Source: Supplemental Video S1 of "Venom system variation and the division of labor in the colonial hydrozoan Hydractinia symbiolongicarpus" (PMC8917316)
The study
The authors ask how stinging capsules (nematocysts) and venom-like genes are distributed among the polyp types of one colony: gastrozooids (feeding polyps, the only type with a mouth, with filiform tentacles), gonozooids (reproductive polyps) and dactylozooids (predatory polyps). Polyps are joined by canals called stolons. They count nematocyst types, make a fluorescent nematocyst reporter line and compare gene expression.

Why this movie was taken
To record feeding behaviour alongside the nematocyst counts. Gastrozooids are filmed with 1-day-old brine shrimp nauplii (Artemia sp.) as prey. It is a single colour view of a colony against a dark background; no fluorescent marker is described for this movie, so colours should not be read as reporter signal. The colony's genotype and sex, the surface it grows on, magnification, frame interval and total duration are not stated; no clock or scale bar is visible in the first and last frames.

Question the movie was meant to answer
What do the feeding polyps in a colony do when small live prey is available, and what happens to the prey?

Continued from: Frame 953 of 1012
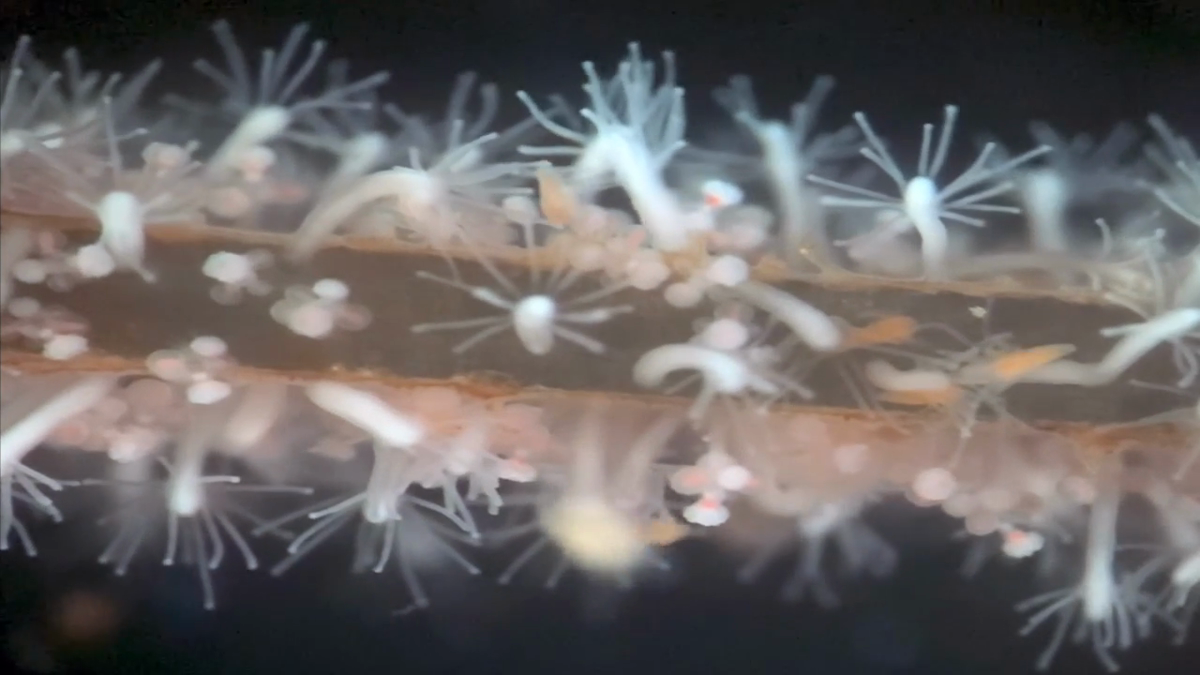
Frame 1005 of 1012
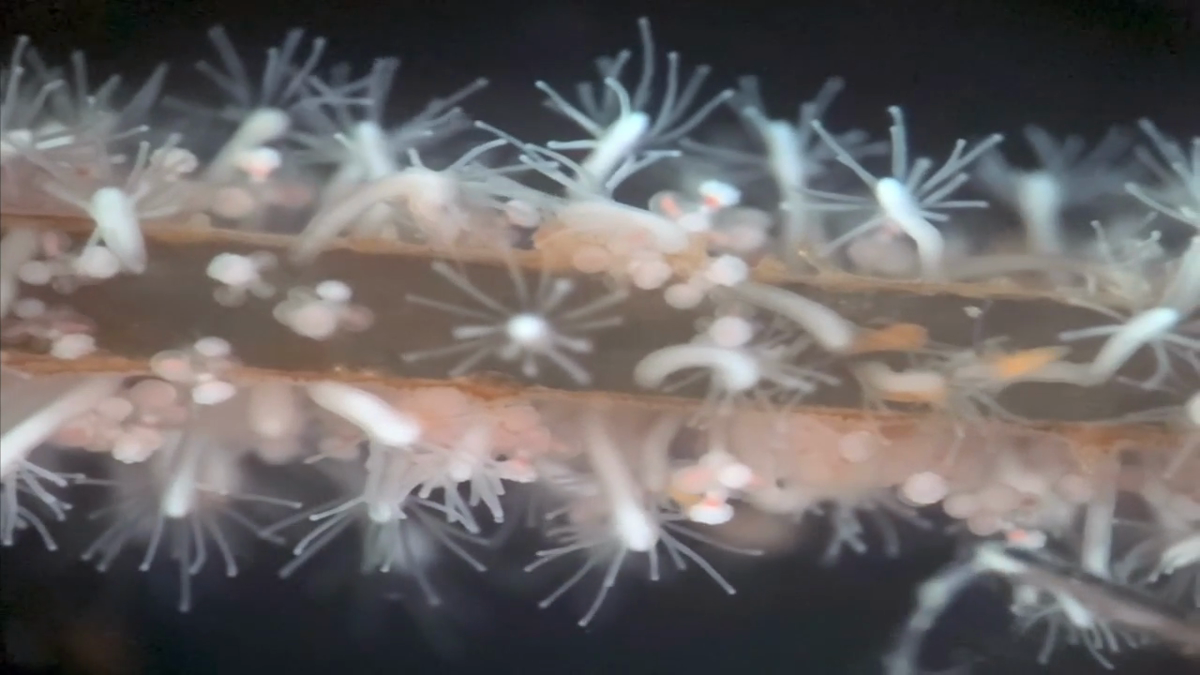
The second upper-edge gastrozooid lays its whole column over its neighbour's nauplius. Its tilt carries it almost flat across the gonophores by about 975, with oral end and tentacles directed at the prey. The polyp that first held the nauplius comes free, stands upright behind and tips its crown the other way. The prey, now low among the gonophores, stays visible beside the second polyp's oral end until about 990 and is then covered. It could be hidden, escaping or being taken; no mouth opening shows. One-sided ectodermal contraction would explain the bend, and its direction and delay favour recruitment to a neighbour's catch over simple crowding, though one case cannot exclude chance.

On the lower edge, the crown where I suspected a snag extends outward as its nauplius slips inward to the gonophores, which weakens that catch.

Near the small captor, the nauplii remain. One still has a gastrozooid's mouth against it and barely moves, while the one by the far-end polyps goes on pivoting. The upright far-end polyp's crown swings back and fans. A substrate gastrozooid without prey turns its mouth. The tool returns over a lower-edge crown; distant polyps stay extended, so even this disturbance stays local.

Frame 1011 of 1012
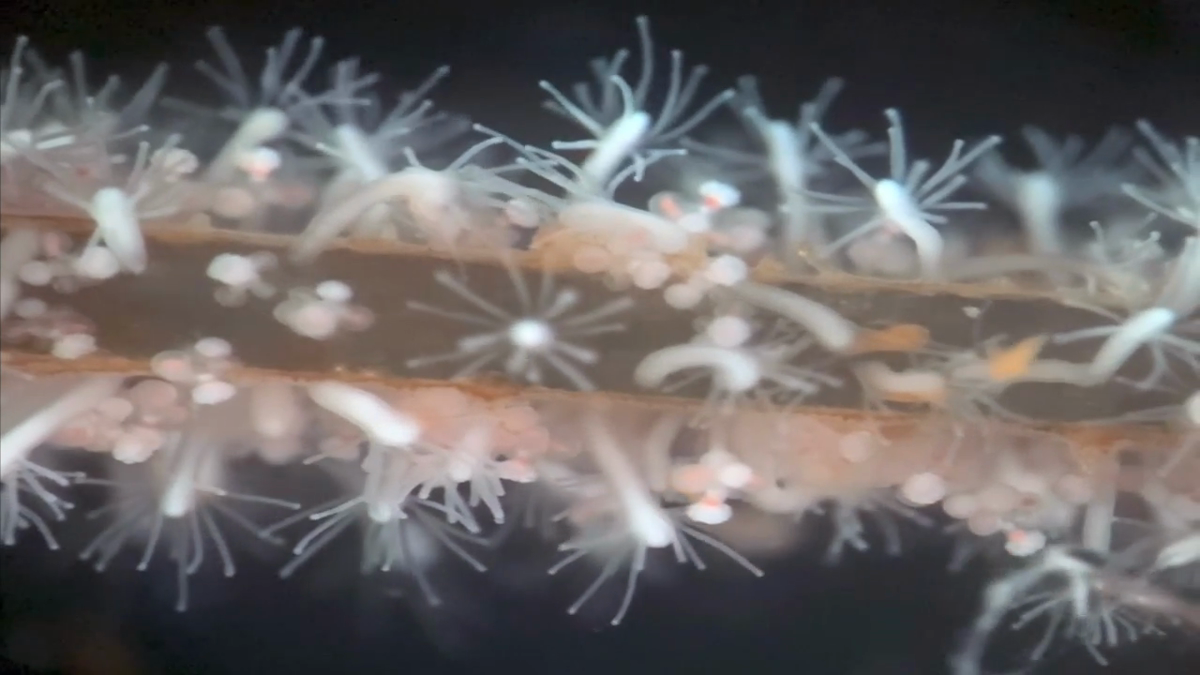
The nauplii near the small captor end the movie in different states of restraint. One still pivots, swinging its narrow end away from the colony edge while its broad end stays by the tentacles, as a live animal on a nematocyst tether would. The other two lie still, one with a stretched gastrozooid's mouth against its end and one along the underside of the small captor's column. Venom delivered at the mouth may have immobilised them. Neither has been swallowed, and no gaping mouth shows.

On the lower edge, the nauplius that slipped among the gonophores disappears while the gastrozooid beside it swings its crown toward that side. The bend could be pursuit or chance; no capture is visible. The upper-edge gastrozooid lying over its neighbour's catch stays down and the prey does not reappear, so its fate remains unresolved. An upper-edge gastrozooid without visible prey tilts the other way, so bending stays individual to the end. The tool shifts outward and the nearby crown remains fanned, again without lasting contraction.

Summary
This colony hunts through many semi-independent gastrozooids. In this species their tentacles carry mostly adherent desmonemes, while small euryteles, the likely venom carriers, ring the mouth (PMC9959030). The movie shows a matching sequence: prey is held at the tentacles, the column bends, and the mouth end comes to rest against it. At frame 181 most gastrozooids stood extended, and several bent before any nauplius was clearly visible (257–345). A lower-edge polyp then extended its mouth to a stalled nauplius (357–381), and a blurred one curled inward with prey at its tip (417–485). An upper-edge captor began bending more than ten frames after prey arrived (471–527). A small substrate captor (527–641) and a central one (589–693) each brought the mouth to a nauplius, which then stopped moving. Another gastrozooid stretched until its mouth met a nauplius at about 930. Neighbours sometimes bent toward these catches (543–589, 721–745, 781–847, 943–1005). Many other nauplii crossed crowns and left (447, 737, 847). Most polyps stayed extended, so responses were local.

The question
Largely answered for holding and mouth contact, not for eating. Gastrozooids snare some nauplii, bend their columns and touch the prey with the mouth end, best seen at 357–381, 471–527, 641–693 and 917–953. The authors' legend says this touch appears to paralyse or kill the shrimp and that consumption is not shown. In agreement, prey at the small and central captors went quiet around mouth contact, but I saw no gape, complete swallow or definite gut bulge. Prey that shrank from view was often only covered: the small captor's nauplius remains visible under its column to the end. The central captor's prey fades from view by about 885 and the late upper-edge prey by about 995, so their fates are unknown. Nematocyst discharge and venom action cannot be resolved.

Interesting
1. Tentacles may hold and the mouth subdue. A nauplius with no mouth seen on it still swings through 25–30° late in the movie (777–1011), while those with a mouth end against them lie almost still (641–693, 933–1011). I am fairly sure of the movements, less of the cause, because one nauplius grew quiet before the mouth reached it. Limb-beat tracking around timed mouth contacts, with discharged capsule types identified on the prey, would test this.

2. Gastrozooids bend toward neighbours' prey. One stretched toward the small captor (543–589), and an upright upper-edge polyp stayed straight for about fifty frames before lying over prey its neighbour held (943–1005). The authors also report such bending. My confidence in recruitment is moderate, since polyps also bend without prey. Comparing bend directions near prey extract, near a captor and without prey, with stolons intact or cut, would separate dissolved cues from colony signals.

3. Contact often fails to secure prey (737, 813–847). Capture may need a threshold number of adherent threads, or hungry, well-armed tentacles. I am moderately sure of the escapes, though some nauplii were probably at another depth. Two-angle high-speed filming, with starved and fed gastrozooids compared and discharged capsules counted, could test this.

